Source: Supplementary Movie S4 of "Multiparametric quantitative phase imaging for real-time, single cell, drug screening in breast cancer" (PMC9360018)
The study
The authors use a label-free microscope (differential phase contrast, 10x objective) inside an incubator to measure the mass of cultured breast cancer cells over time, with and without cancer drugs, in 96-well plates.

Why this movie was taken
It is a close-up of an individual MDA-MB-231 human breast cancer cell treated with DMSO, the drug solvent, as a control for the drug-treated cells. There is no stain or fluorescent marker. Colour is computed from the phase shift of light and reports dry mass per area, from blue (0) to dark red (about 1.7 pg/µm²). The green line is the automatically segmented boundary. Single panel; the printed clock runs from 00 h to 20 h. The paper states imaging every 20 min, which fits the roughly 62 distinct frames. Imaging began about 3 h after solvent was added. Scale bar 20 µm.

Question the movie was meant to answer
How do the mass, shape and behaviour of a single solvent-treated cell change, if at all, over the recording?

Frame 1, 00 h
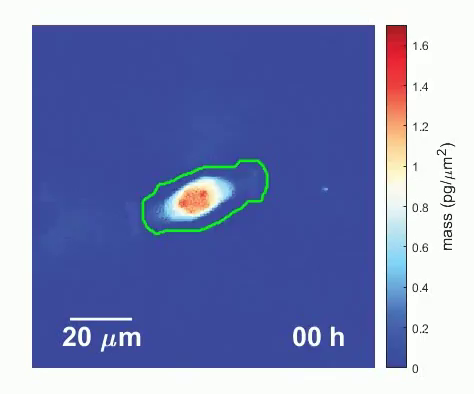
The system is a single MDA-MB-231 cell, from a triple-negative breast cancer line known for its mesenchymal, spindle-like shape and active crawling. Such a cell normally holds the dish through integrin adhesions, pushes out thin actin-rich protrusions and pulls its body along with myosin. Meanwhile it builds protein, lipid and nucleic acid, gaining mass until it rounds up and divides. Published doubling times for this line are roughly a day or more, so 20 h may or may not include a division. The map reports dry mass per area, which depends on both how thick the cell is and how concentrated its contents are. As a solvent control, the cell shows what growth, shape and movement look like without drug.

About 3 h after DMSO was added, the cell looks attached, elongated and in interphase. Its mass is heaped in a spindle-shaped body about 20 µm long, peaking near 1.2–1.4 pg/µm² over what is probably the nucleus and the thick cytoplasm around it; the denser specks there could be nucleoli, but nothing labels them. The body tapers at both ends, and the roughly 40 µm outline takes in margins close to background, where any protrusions must be very thin. I see no mitotic rounding, blebbing or fragmentation, though one frame cannot show growth or migration.

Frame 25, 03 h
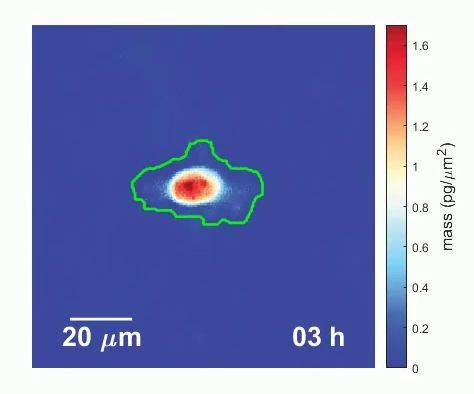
The cell is crawling persistently toward its broad fan, stretching and then pulling its rear up behind it. Over the first two hours or so it lengthened from about 40 to 55 µm, with a broad, thin fan at one end and a narrow tail at the other: the front-rear polarity of a crawling mesenchymal cell, probably with actin pushing the fan outward. The view is re-centred on the cell, so its travel shows only against the whole-field movie of the same recording. There the fan's edge and the body each move about 35 µm in the fan's direction by 03 h, roughly 13 µm/h. Near the end the tail springs forward by about 14 µm in one 20 min step, probably as its adhesions release under myosin tension. That leaves the cell about 42 µm long, with a new lobe on its flank.

Peak density swings with shape, falling to about 1.2 pg/µm² when the body is stretched and reaching 1.6 or more when it is compact, as now, while total mass changes little. That is the cell thickening and thinning, not growing in bursts. The thin margins stay spread and the dense specks persist, so this is not mitotic rounding.

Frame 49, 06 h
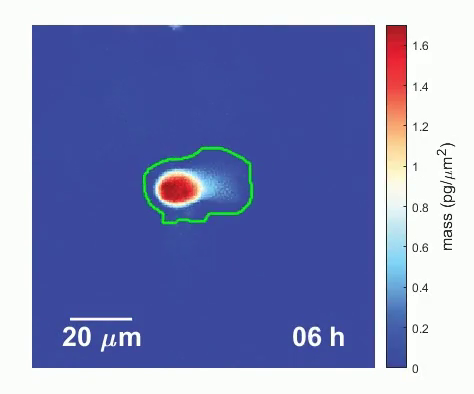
The cell completes a clear crawling cycle and ends in its most compact state so far. It stretches from about 42 to 51 µm by 04 h, with a narrow tip at the rear and a broad sheet in front. The tip then withdraws by about 15 µm in one 20 min step while the body jumps about 7 µm toward the sheet, probably as rear adhesions release under myosin tension. Over the whole interval the body and the sheet's edge each advance about 25 µm relative to the dish, roughly 9 µm/h, in the same direction as before.

At 06 h the body is a compact oval, about 15 by 12 µm, at the rear of a thin sheet. Since the cell keeps moving that way, the sheet is the leading lamella with the nucleus carried behind it. Most of the body now approaches 1.7 pg/µm², so the specks no longer stand out. Its smaller footprint suggests thickening more than growth. Early mitotic rounding is possible, but the spread, advancing sheet argues against full rounding.

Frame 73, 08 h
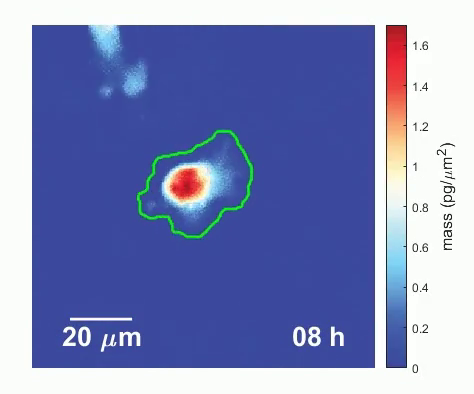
The cell has stopped stretching along one axis and protrudes in several directions, yet it still creeps toward its broad sheet at a slower pace. Thin spikes appear on opposite flanks of the body soon after 06 h and fade within about 20 min. By 07 h the margin is nearly round, and by 08 h it has separate lobes on several sides. Actin-driven protrusions are probably competing, which would weaken the single front. Even so, front, rear and body each advance roughly 12–16 µm relative to the dish, about 6 µm/h, so the sheet remains the leading edge and the cell is not anchored in place.

Peak density dips briefly as mass spreads into the sheet, then recovers, again fitting reshaping better than growth. The body stays compact for two hours while its thin skirt widens and moves, which makes the mitotic rounding raised earlier unlikely.

Thin material at the field edge, probably a neighbour's protrusions, comes and goes before reaching much farther in at 08 h. It remains over 20 µm away, with no visible contact.

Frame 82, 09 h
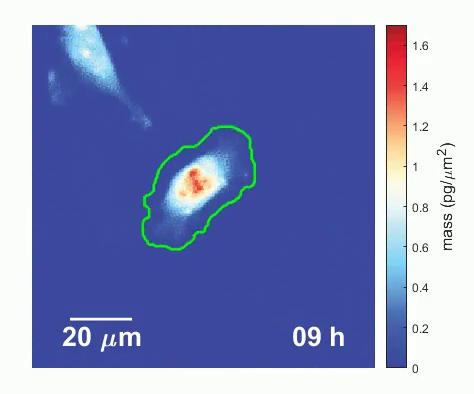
The cell resolves its competing protrusions into one new, oblique axis and relaxes out of its compact state, as its crawl slows almost to a stop. Over about an hour its side lobes draw in or merge, while opposite ends extend to give an outline roughly 46 µm long. The body still moves about 6–7 µm in its old direction relative to the dish, but each 20 min step is shorter than the last. Opposing adhesions along the new axis are probably pulling it flat as central myosin tension eases.

Peak density drops from about 1.65 to 1.4 pg/µm², mostly in the first 20 min, while the dense region widens and total mass stays nearly constant, so this is flattening. The dense specks reappear as a branched cluster, perhaps nucleoli in a thinner nucleus, further evidence for interphase.

The neighbour now shows itself as a flatter, spindle-shaped cell: its separate patches give way to a continuous process that advances about 12 µm, with its body following. Its tip stops roughly 11 µm from the cell's outline, so contact does not explain the realignment.

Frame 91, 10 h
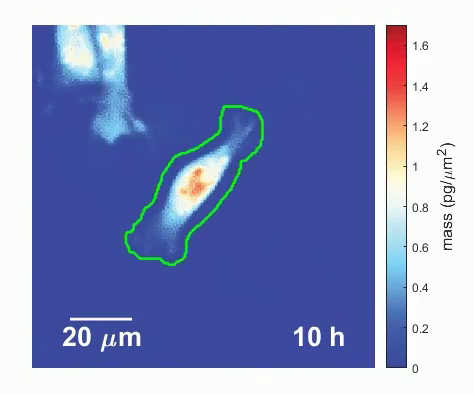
The cell stops travelling and stretches into its longest shape so far, about 60 µm, with both ends pulling outward and the body held between them. One end reaches out by roughly 8 µm and the other by about 6 µm, while the dense body stays within about 2 µm of where it began. By 10 h one end is a narrow stalk with a spread pad, the other a broader forked lobe, and both lie along the new axis. This looks like a tug-of-war between two adherent protrusions, with neither established as the front, so the directed crawl of the first eight to nine hours has stalled. Peak density falls to about 1.3 pg/µm² as the body stretches, again fitting thinning.

Nearby, the neighbour's long process disappears within about 20 min, probably by rapid retraction. Two adjacent dense bodies then appear, one bearing a new process that ends in a fan; whether they are separate cells is unclear. The new tip remains about 10 µm or more from the tracked cell, with no visible contact.

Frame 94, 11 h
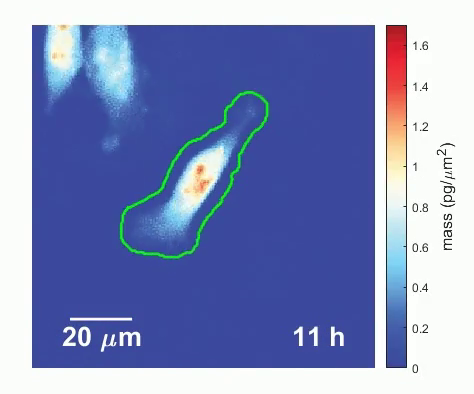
The cell regains a lopsided, crawling-type shape: one end becomes a broad fan and the other a thin, tail-like stalk. In what is probably one 20 min imaging step, the forked lobe fills in and widens from roughly 20 to 25 µm, with more mass reaching into it from the body. Actin-driven spreading could fill the gap between the forks while cytoplasm flows in behind. The opposite stalk thins and its pad shrinks to a small rounded tip, which keeps its place or reaches slightly outward, while the fan's edge advances about 3 µm, so the cell lengthens to about 65 µm. The dense body shifts about 2 µm toward the fan relative to the dish, a small first sign that the tug-of-war may be tipping that way. Peak density stays near 1.3–1.4 pg/µm², giving no sign of mitotic rounding.

The two neighbouring bodies now taper separately across a clear gap, which favours two cells. One loses its fanned process, leaving a faint patch that is probably a retracting tip or a residual adhesion, about 20 µm from the tracked cell.

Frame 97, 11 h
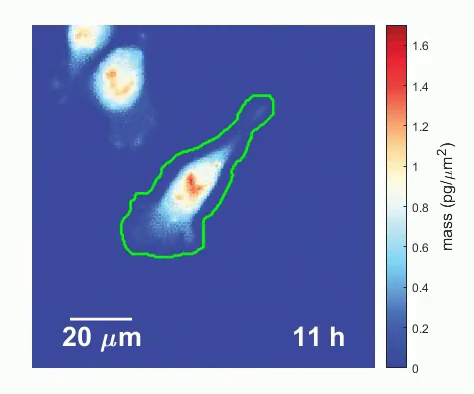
The cell now pulls its body toward the broad fan, the move expected if the fan is becoming its front. In what is probably one 20 min step, the dense body and its specks shift about 6–7 µm that way relative to the dish while the fan's far edge advances about 4 µm; the opposite stalk thins, with its tip left in place. Myosin may be drawing the nucleus and cytoplasm forward against the fan's adhesions. This resembles a crawling step in a new direction, but the stalk has not let go, so it is not yet sustained migration. Peak density stays near 1.4 pg/µm², with no sign of mitotic rounding.

The nearer neighbour contracts from a flat spindle into a compact body about 16 by 20 µm, its density rising from about 0.7 to 1.2 pg/µm². A thin veil ending in two specks remains, so the patch noted earlier was probably part of a sheet still attached. Recoil after its far end released seems likelier than mitosis, though early rounding is possible. The veil stays about 12 µm from the tracked cell.

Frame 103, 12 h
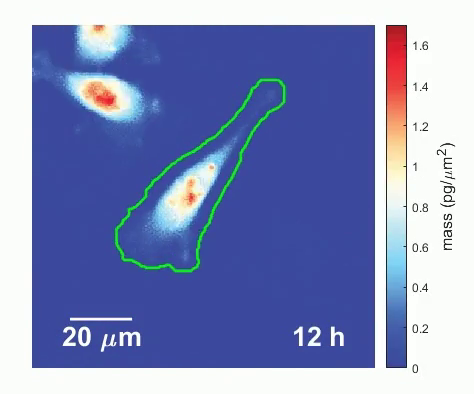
The cell is still being pulled from both ends. Over what are probably two 20 min steps it reaches its longest shape yet, over 70 µm. The fan's edge advances a further 3 µm or so, but the opposite tip also moves out by about 5 µm. That end is therefore not behaving like a trailing tail and probably keeps its own protrusion and adhesions. The flanks straighten, as expected for a cell body under tension. The dense body shifts about 3 µm toward the fan in the first step, then holds or slips back slightly, so its forward move pauses. Its peak rises briefly to about 1.5 pg/µm², then falls to about 1.4, too fast to be growth.

The nearer neighbour re-polarises rather than rounding up. It sends a process away from the tracked cell, then becomes a compact spindle along that new axis, making the early mitosis considered before unlikely. Its density rises to about 1.5 pg/µm², perhaps because mass is drawn in from its fading veil and packed into a thicker body.

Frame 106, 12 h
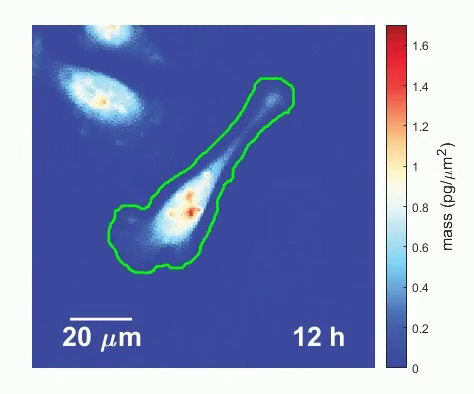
The cell makes another body move toward the fan, though its opposite anchor still holds. In what is probably one 20 min step, the dense specks and the body's leading edge shift about 4–5 µm together, suggesting that the nucleus and surrounding cytoplasm move forward rather than mass simply redistributing. Behind them, the stalk is drawn into a long, narrow strand, and its tip gains mass but reaches only about 1 µm farther out. That suggests an adherent pad under tension, not a released tail. The fan's far edge advances about 2 µm; mostly the fan pushes a lobe out from one flank, so protrusion is probably being redirected sideways. Peak density stays near 1.4 pg/µm².

The nearer neighbour relaxes and flattens, its peak falling from about 1.5 to 1.1 pg/µm² as its body lengthens slightly and an internal dense speck stands out. The tracked cell's steady peak argues against a field-wide imaging change. Its process pointing away fades, so the new polarity noted earlier was short-lived.

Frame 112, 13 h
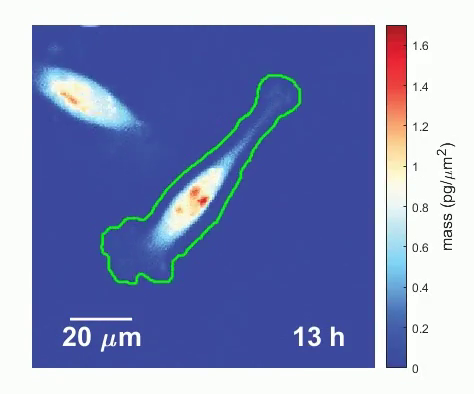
The cell gives back most of its last step toward the fan, yet keeps the larger part of the ground it has gained that way since 10 h. Over what are probably two 20 min steps, the fan's edge advances about 6 µm; the specks barely shift at first, then slide with the body about 3 µm back toward the stalk. They still lie roughly 10 µm closer to the fan's side than at 10 h, so the balance has wavered rather than reversed. The opposite pad loses its compact clump and spreads into a faint fan reaching about 2 µm farther, probably a renewed protrusion there. With both ends adherent, the outline reaches roughly 85 µm and the body slims into a spindle. The first fan thins and forks as a flank draws in, perhaps losing cytoplasm to the retreating body. Peak density touches about 1.5 pg/µm², probably from narrowing, with no rounding.

The nearer neighbour also narrows into a spindle, moving about 5–7 µm away as its veil fades. The other neighbour compacts above 1.6 pg/µm² with a forked process, then almost leaves the field. Neither visibly touches the tracked cell.

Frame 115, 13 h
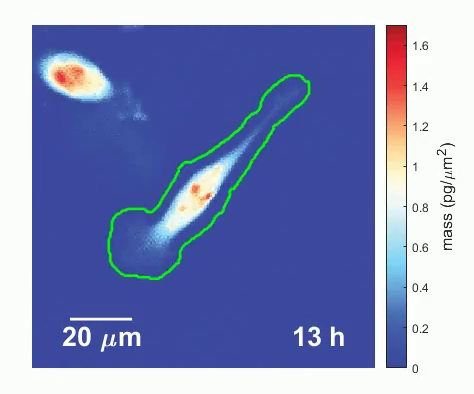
The cell resumes its slow move toward the fan. In what is probably one 20 min step, the body and its dense specks shift about 3 µm that way relative to the dish, undoing the previous slip, and the fan's edge creeps forward by about 2 µm. The stalk's tip narrows but stays within about 2 µm of its former place, so this end behaves as an anchor rather than a second front. The fan loses its fork and rounds off as a faint wedge of mass spreads into it from the body, probably cytoplasm flowing into a sheet that is still adherent. The outline stays near 85 µm long, so the cell remains under tension. Its peak eases to about 1.4 pg/µm².

The nearer neighbour recoils from about 35 to 25 µm long, and its peak rises from about 1.25 to 1.5 pg/µm². The end facing the tracked cell withdraws about 13 µm, leaving specks that may be retraction fibres or residual adhesions. A very faint veil still extends toward the tracked cell, with no clear contact.

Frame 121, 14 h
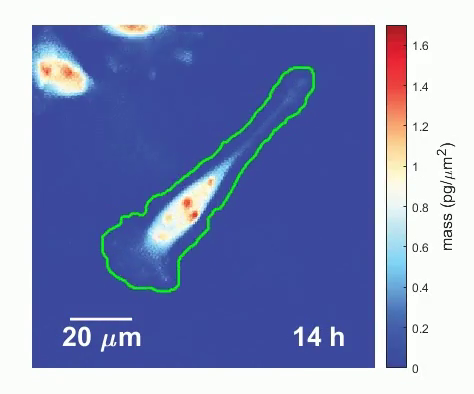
The cell carries its body farther toward the fan without releasing the stalk. In what are probably two 20 min steps, both ends first push out a micrometre or two while the dense specks stay put. The specks and body then move about 6–8 µm toward the fan relative to the dish as its edge creeps on another 3 µm. This order fits protrusion followed by myosin pulling the nucleus and cytoplasm forward. The body becomes blunt toward the fan and drains into a thinner stalk behind, whose tip holds its position, leaving the cell about 90 µm long. The front and body are now advancing, but without rear release the cell is paying out a tether behind it. Peak density remains near 1.4–1.5 pg/µm².

The nearer neighbour moves farther away and its retraction specks vanish. Another cell sends a thin sheet into view, then its dense body follows into the same place, a more typical crawling sequence. It remains well clear of the tracked cell.

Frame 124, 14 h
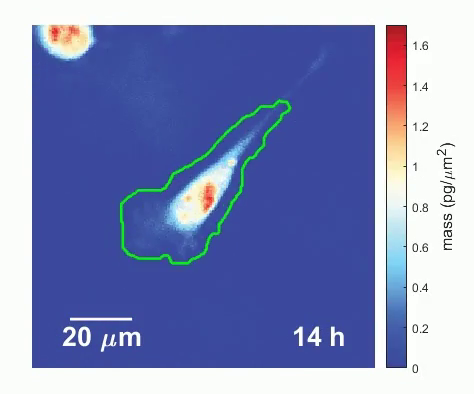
The cell crawls on toward its fan while the stalk's far end stays anchored, so the tether behind it is drawn thinner. In one 20 min step, the body moves about 5 µm, and its specks somewhat more, in the fan's direction relative to the dish, and the fan's edge advances about 5 µm. Everything seems to shift the other way only because the view re-centres on an outline that now misses the stalk's end. That end survives as a threadlike strand whose tip stays within a few micrometres of its old place. The outline shortens to about 70 µm, but including the strand the cell still spans about 90 µm, so it remains under tension.

Within the cell, the body becomes shorter and more teardrop-shaped. Two dense specks merge into one streak near 1.5 pg/µm², perhaps as the nucleus turns or is reshaped by contraction. Faint mass extends from the body into the fan, which has rounded its flank, as expected for a spreading front.

The visible neighbour looks rounder and slightly denser and has moved several micrometres farther away, but the field edge cuts it off, so mitotic rounding cannot be judged.

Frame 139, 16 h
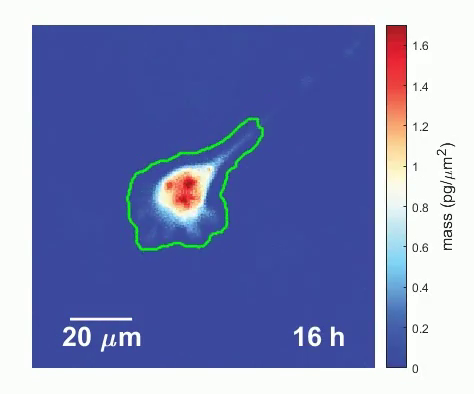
The cell migrates steadily toward its fan, stretching a fine tether to its old anchor, then contracts into a compact mound. Relative to the dish, the body travels about 25 µm in the fan's direction in under two hours, roughly 15 µm/h, and the fan's edge advances about 17 µm. The stalk's far end stays in nearly the same place, so the cell reaches about 95 µm because its body leaves, not because the tip extends. In the last 20 min step, the body and the fan's front both lurch about 8 µm forward, the fan breaks into short lobes around the body and the strand becomes almost undetectable. Contraction driving the body forward, or sudden slackening of the tether, would both fit. A faint patch still marks the old anchor, so the strand has probably thinned rather than broken.

Peak density dips to about 1.3, then climbs to about 1.65 pg/µm², mostly during the final contraction, which fits thickening rather than growth. The earlier streak separates into three specks that persist, probably nucleoli, and the body still tapers, arguing against full mitotic rounding. The dense neighbour drops out of view as the tracked cell moves off.

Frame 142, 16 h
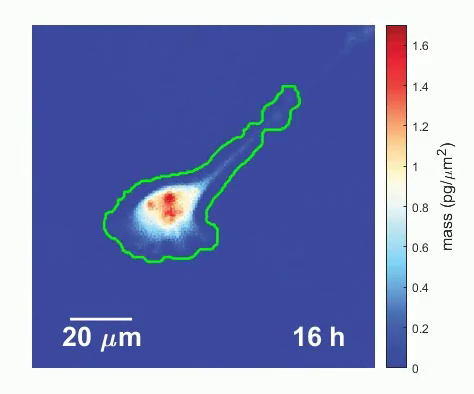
The cell pauses its advance and spreads out again around its body, while a very thin strand still ties it to its old anchor. In what is probably one 20 min step, the three dense specks stay within about 1–2 µm of their place relative to the dish and keep their arrangement, so the nucleus is essentially stationary although the view shifts around it. The short lobes blend into a broad, smoother skirt, perhaps as renewed actin-driven spreading evens out the margin, but its far edge does not clearly advance.

Behind the body, a faint thread leads to patches at the field edge that lie where the stalk's end was anchored before, so the stalk had not been released. A weak swelling on the strand sits where a remnant speck was seen earlier, perhaps a local adhesion along it. The body broadens as much of its dense core falls from about 1.4 to 1.2 pg/µm², fitting flattening after the contraction and arguing further against mitotic rounding.

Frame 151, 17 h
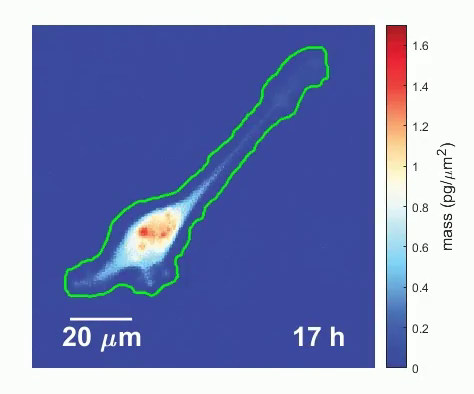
The cell reverses: it draws its body back along the tether toward its old anchor and becomes a spindle under tension from both ends. Over roughly three imaging steps the body moves about 15 µm in that direction relative to the dish. The far edge of the former front stays nearly in place while its broad skirt gathers at one corner, which becomes a narrow, mass-filled process in the last step, with a small spiky lobe left on the flank. The old front is probably turning into a tail as the body is pulled out of it. On the other side the thread thickens and leads into a faint fan at the anchor, as if cytoplasm now flows that way, so that end was still attached.

The three dense specks keep roughly the same pattern while turning together by about 70°, spread over all three steps. That suggests the nucleus rotates as a unit, perhaps turned by uneven cytoskeletal pull during the reversal, and favours nucleoli. In other cells confined to a bipolar shape, nuclei also shuttle to and fro under cytoskeletal forces (PMC3972233).

Peak density falls from about 1.6 to 1.4 pg/µm², fitting renewed stretching without mitotic rounding.

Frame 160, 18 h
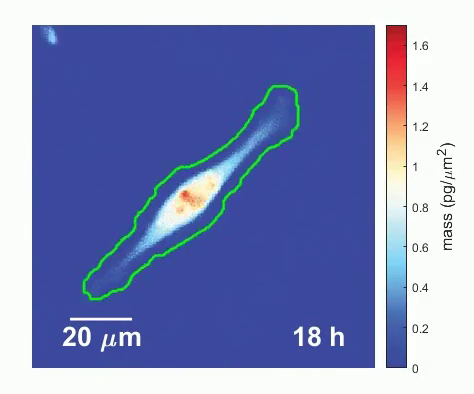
The cell completes its polarity reversal by releasing its former front and carrying its body back toward the old stalk. The flank lobe and skirt withdraw, and the process where the fan had been retracts by roughly 17 µm in the first step, shortening the outline from about 115 to 100 µm. The stalk's far end stays fixed to the dish throughout. In that same step the body moves about 18 µm along its axis and briefly compacts to about 1.65 pg/µm², and the stalk thickens, probably as myosin contracts the cell and drives cytoplasm toward the anchor. The body then relaxes and lengthens.

In the last step, probably 20 min, the dense specks and body slide another 11 µm or so toward the stalk. The specks largely keep their pattern, suggesting the nucleus was pulled along whole. In all, the body moves over 30 µm in an hour, the fastest sustained movement so far.

The process left behind thins to a trailing tail that still holds on, so the body sits between two faint ends with the anchored one now leading. Peak density settles near 1.4 pg/µm² in a tapered spindle, without mitotic rounding.

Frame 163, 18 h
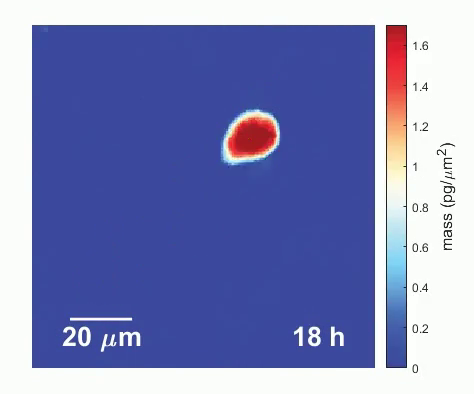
The cell abruptly gives up its stretched spindle and rounds up, the strongest candidate so far for entry into mitosis. In what is probably one 20 min step, both long processes disappear and a cell about 100 µm long becomes a smooth, steep-edged oval roughly 20 by 16 µm. Much of it now reaches or exceeds the 1.7 pg/µm² ceiling of the scale, so any specks or chromosomes are hidden. In other adherent cells, mitotic entry loosens integrin adhesions while cortical actomyosin and osmotic swelling round the cell, which would fit this speed.

The body reappears about 29 µm along its former axis, over one process, as if the opposite end released and the cell recoiled toward the remaining anchor. Sudden detachment without mitosis remains possible; the smooth edge, without visible blebs or fragments, makes apoptosis less likely. The segmentation outline is missing here, so identity rests on this position. The density jump is too fast for growth and must mainly reflect thickening.

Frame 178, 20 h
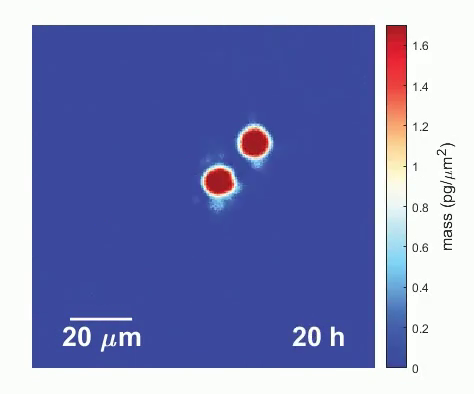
The cell divides, so the rounding in the previous note was mitotic entry rather than simple detachment. It first loses its last taper and stays a smooth sphere about 17 µm across for roughly two 20 min steps, probably while the spindle aligns its hidden chromosomes. Within the next step two bodies replace it. The furrowing itself falls between images, but one body tapers toward its sister, perhaps a remnant of the bridge left when the actomyosin ring closed.

The daughters start unequal in shape rather than in mass: one is flatter, at about 1.2–1.4 pg/µm², while the other stays at the scale ceiling, yet the map gives about 170 pg for the first and at least 155 pg for the second. The mother's mass, at least 320 pg, is thus shared nearly evenly. The flatter daughter soon thickens, and by 20 h both are rounds about 11 µm wide, 17 µm apart centre to centre. Faint fringes around them may be blebs, remnants or early respreading, and the recompaction probably reflects a cortex still contracting after division. Neither daughter fragments. The solvent-treated cell thus remained able to divide.

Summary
The system is one MDA-MB-231 cell that crawls, anchors itself, reverses, then rounds up and divides. The view follows the cell, so its travel shows only against the whole-field movie of the same recording. Over the first 9 h it migrated about 80 µm in a nearly straight line at roughly 6–13 µm/h, with a broad sheet in front and a rear that stretched and snapped forward. From about 09 to 10 h it stalled and stretched along a new axis. It then crawled about 50 µm toward a new fan by 16 h, while the far end of its stalk stayed fixed to the dish and was drawn into a thread. Between 16 and 18 h it withdrew its front and moved some 45 µm back along that tether. This is probably actin protrusion at the front opposing integrin anchorage and myosin contraction. At 18 h it recoiled a further 29 µm, rounded near the old anchor, and two daughters appeared about an hour later. Before mitosis, peak density rose during compaction and fell during stretching while total mass changed little, so short-term swings mainly report thickness. Neighbours came and went without visible contact.

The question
The movie answers this fairly well for one cell. Shape and behaviour are clear: a migrating interphase cell (00–09 h), a tethered stretch and reversal (10–18 h), then rounding and division, with two daughters at 20 h. Mass rose steadily. Reading the colour map within the outline gives about 210 pg in the first hour and about 305 pg just before rounding, a gain of 4–5 pg per hour or about 2% per hour, with scatter near 12 pg between images. The rounded cell holds at least 320 pg and its daughters about 160 pg or more each, so division was nearly even. The scale saturates in round cells and the outline misses parts of the stalk, so these are estimates. In the whole-field movie, both daughters later spread and separate, so division was followed by recovery. Without an untreated control, one cell cannot show that DMSO has no effect.

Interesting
1. The stalk's end stayed within a few micrometres from about 12 to 18 h while the body left and returned, and the cell rounded close to it. Such a lasting anchor may have guided the reversal. Confidence is high for the anchoring and low for the cause. Labelled paxillin or vinculin, with the thread cut by laser at 15 h, would test it.

2. The daughters separated within about 5–20° of the earlier spindle axis. In other adherent cells, retraction fibres provide a memory of interphase shape and help orient division (PMC7614879). Confidence is moderate for the alignment, since chance could give it in one cell, and low for the cause. Many divisions on micropatterns, with fibres cut by laser, would test it.

3. The dense specks kept their pattern while turning together by about 70° between 16 and 17 h, just as the cell reversed. They may be nucleoli in a nucleus rotated by uneven cytoskeletal pull. Confidence is moderate. DNA and nucleolar labels, with dynein or LINC-complex disruption, would test this.

